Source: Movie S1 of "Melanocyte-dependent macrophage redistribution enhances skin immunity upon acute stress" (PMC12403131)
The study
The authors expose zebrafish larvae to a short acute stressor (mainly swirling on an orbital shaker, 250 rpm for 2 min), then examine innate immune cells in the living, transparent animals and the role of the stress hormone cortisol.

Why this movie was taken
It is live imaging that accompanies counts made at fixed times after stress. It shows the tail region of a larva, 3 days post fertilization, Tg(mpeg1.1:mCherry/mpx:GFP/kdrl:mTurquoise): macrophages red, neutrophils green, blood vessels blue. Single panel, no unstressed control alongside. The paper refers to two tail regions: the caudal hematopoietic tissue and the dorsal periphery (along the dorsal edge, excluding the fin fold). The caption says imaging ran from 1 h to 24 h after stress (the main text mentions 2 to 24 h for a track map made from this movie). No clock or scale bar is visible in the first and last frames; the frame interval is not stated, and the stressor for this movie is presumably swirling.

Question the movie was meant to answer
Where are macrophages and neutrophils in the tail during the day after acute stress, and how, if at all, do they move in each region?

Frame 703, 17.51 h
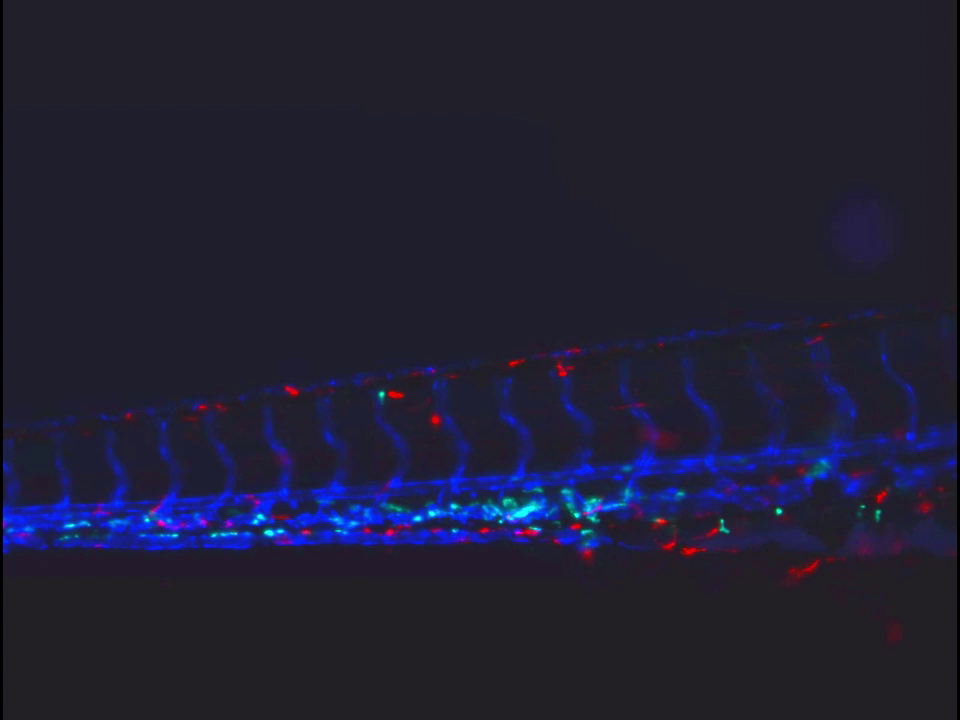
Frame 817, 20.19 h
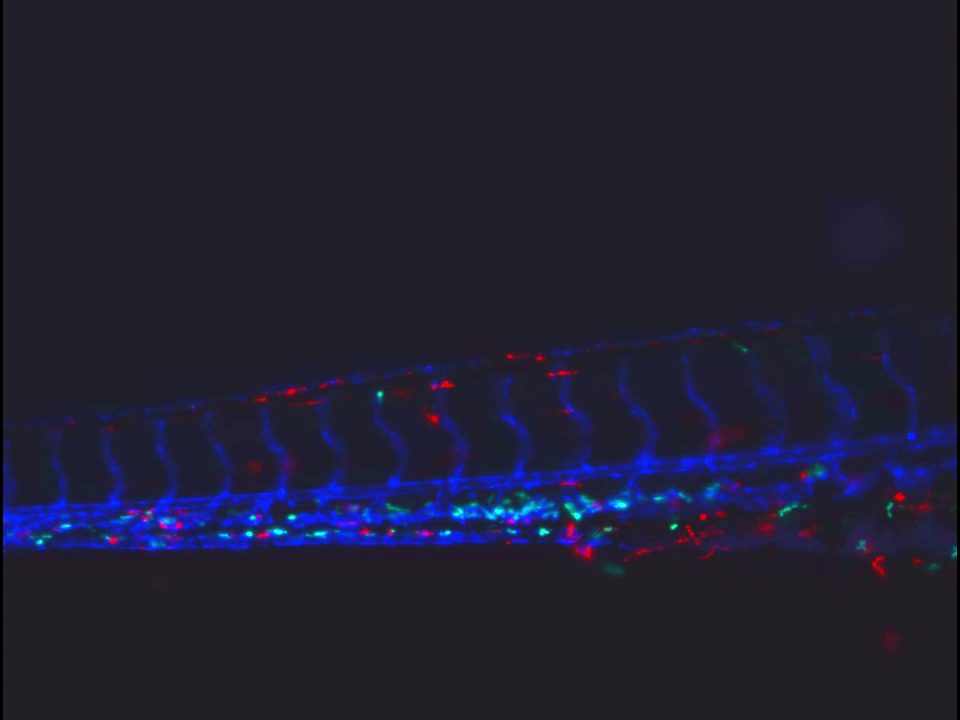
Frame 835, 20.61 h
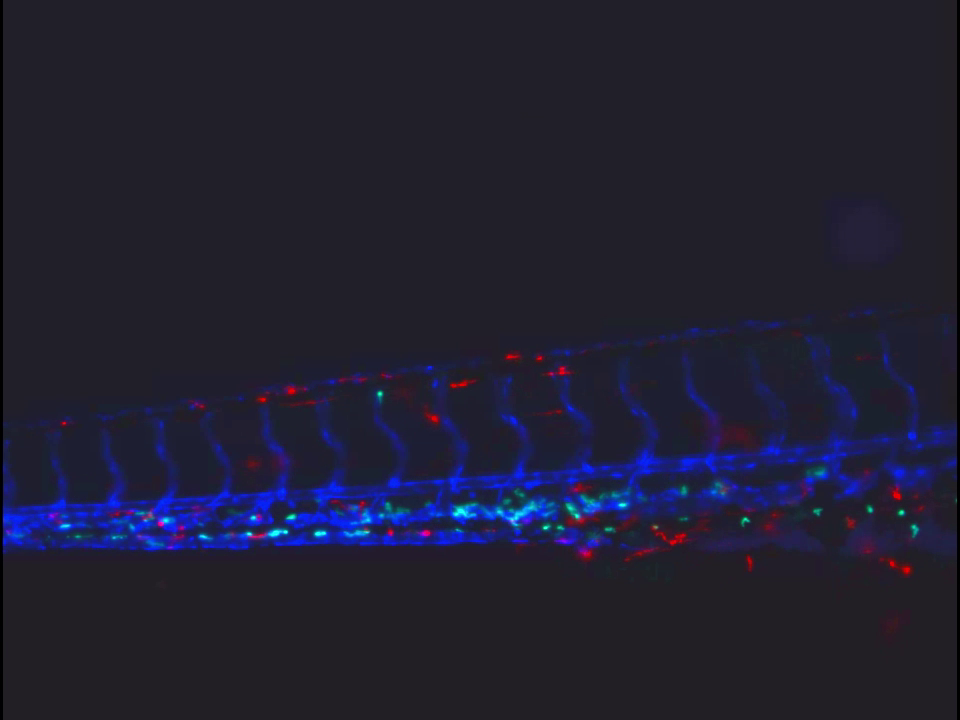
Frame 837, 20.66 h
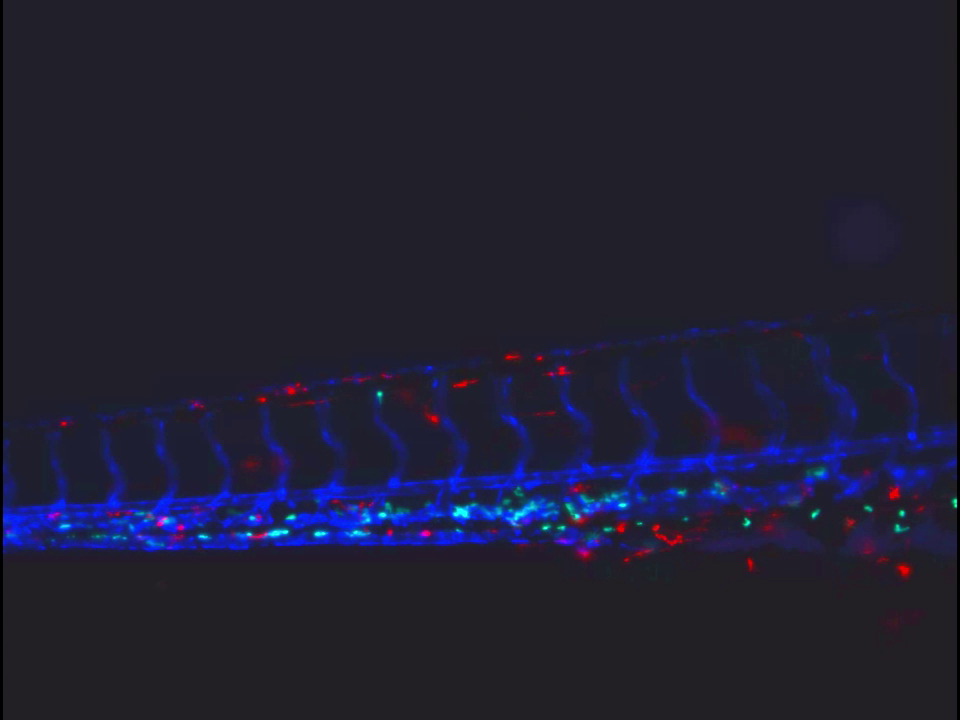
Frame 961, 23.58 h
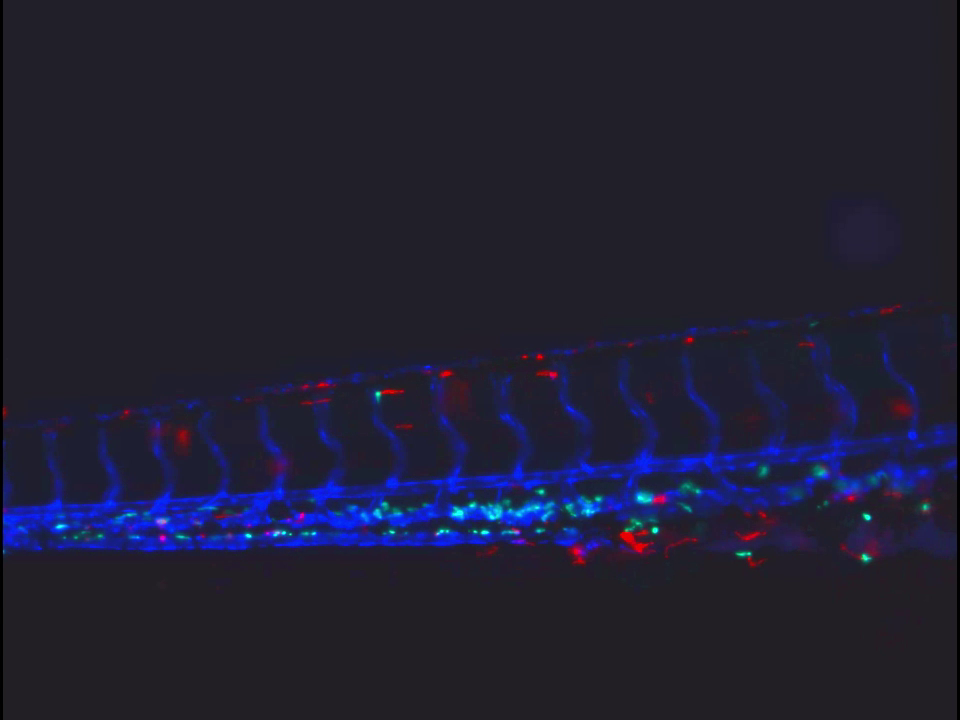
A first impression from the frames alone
A neutrophil parks at one vessel top for over eight hours, visited repeatedly by macrophages but not removed. Frames: one compact, bright mpx cell appears near 15.84 h and stays at the same vessel position to 24 h while other dorsal neutrophils crawl or vanish. One macrophage lies beside it around 17 h. A blurred one is next to it later, and others reach both sides at 22.5-24 h. The neutrophil does not dim or fragment. Knowledge: tissue neutrophils are usually motile, and dying ones are normally taken up by macrophages. Inference: this may be a viable cell arrested inside or against the vessel, perhaps plugging it, under repeated macrophage inspection. An early-arrested, non-edible state is also possible.

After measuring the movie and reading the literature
White blood cell lodges in small vessel mouth
In one stressed zebrafish larva, one neutrophil abruptly appeared at the top of a small trunk vessel and stayed there in a teardrop shape for the last eight hours of filming, with a macrophage overlapping it only in the final half hour.

The tests that would settle the mechanism cannot be run: there are no optical sections, flow tracer, death reporter or unstressed larva. What follows is one event in one anaesthetised, agarose-mounted animal.

The parked cell is real. It appears between decoded frames 629 and 631 (15.8 h) and is found in 175 of 175 decoded frames to 24 h, with no step above 0.9 px. Among 42 dorsal green tracks it is the only one over 3 h; a second lasted 2.9 h and faded, and the rest lasted under 1 h. Brightness and area hold. It is not perfectly still: against the vessel and the dorsal vessel it moves ventrally 2.5-3.7 px in 8 h, about half its head. Long still-looking tracks also occur in the crowded caudal tissue, so immobility alone may not be unusual; the place is.

The best clue to its nature is frame 607, 34 min earlier, when neutrophil signal lies streaked along this same vessel in one decoded frame, down to below the aorta level. Neutrophils were being carried through this lumen. The cell then arrives abruptly, rounds its head within an hour, and keeps a tail along the vessel. Arrest of a circulating cell in the vessel mouth is the simplest reading, at about 70%. That the vessel is a vein, and the tail points downstream, is inferred from the streak's path.

Blockage is not supported by any measurement. One streak before and none after means little when 4 of 7 vessels never showed one, and the vessel did not widen.

'Repeatedly visited' is true by eye but not shown to be a response. Macrophage signal fell near the cell in 21% of frames; matched positions had a median of 5% but a tenth exceeded 36%. One visitor was out of focus and one left a gap. The paper itself describes macrophages patrolling here. Only the last half hour shows overlap, as a macrophage shortens toward the cell. The movie stops there, so 'not removed' holds only to that point.

All five main figures and S1, S2 and S4 were viewed; none shows this cell or neutrophil dwell times, and the one plot made from this movie uses only macrophages. Neutrophil stalls in small vessels are well known in mouse brain. What remains new is a single apparent instance in a zebrafish trunk vessel. Nothing here ties it to stress or cortisol.

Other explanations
1. Viable neutrophil arrested outside the vessel wall: about 18%. For: same projection; macrophages lie on both sides; one finally overlaps it. Against: abrupt arrival, vessel-aligned teardrop.
2. Dead or inert fluorescent remnant: about 8%. For: nearly frozen shape and very low motion. Against: elongated on arrival, rounds within about 1 h, then keeps area and brightness. Death after arrival with GFP retained is not excluded.
3. Different cells in succession: under 2%; 175 of 175 frames, largest step 0.86 px.
4. Display artefact or repeated frames: under 2%; no near-duplicate decoded frames, neighbours move.
5. Chance macrophage passage rather than recruitment: about 75%. For: 21% occupancy lies below the 36% 90th percentile, one visitor is out of focus, one leaves a gap. Against: 21% exceeds the 5% median, and the last macrophage shortened toward the cell and overlapped it. Real uptake versus projection overlap cannot be settled.

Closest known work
Nearest opened: PMC8754422 (passages), a review stating that leukocytes, mainly neutrophils, cause capillary stalls in rodent brain by adhesion. Same: neutrophil held in a small vessel. Differs: mouse disease models. Left as new here: one apparent 8 h arrest in a zebrafish trunk vessel, with a late macrophage contact.
PMC5919759 (passages): about 0.12% of mouse cortical capillaries obstructed per day for over 20 min, most recanalized in 24 h; microsphere plugs drew no microglial response. Leukocytes not labelled.
PMC8453019 (passages): few neutrophils circulate in zebrafish larvae, more without CD18; counted over 5 min, no hours-long arrest in passages read.
PMC6028026 (passages): same cell reporters at zebrafish intersegmental vessels; macrophages drive resolution of wound neutrophils. Differs: wounded tissue.
PMC11710454 and PMC11710767 (abstract openings only): neutrophils plug capillaries in Alzheimer mice.
Ten searches found no hours-long single neutrophil arrest in a zebrafish intersegmental vessel; the search covers titles and abstracts only.

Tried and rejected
Plugging by streak counts: 1 before, 0 after here, but 4 of 7 vessels had none at any time, so no power. Vessel dilation: no change at this segment, neighbours noisy. Macrophage streaks as flow proxy: none found, and no positive case to validate the detector. Macrophage enrichment: within the spread of other positions. My first view that the vertical residual was registration error: withdrawn, since a second reference agrees that the cell shifts ventrally relative to the tissue. Caudal tissue as a dwell control: tracks up to 337 decoded frames (longer than this cell's 175) occur, but crowding may swap identities; if real, immobility for 8 h is ordinary there. Only every second frame was available.

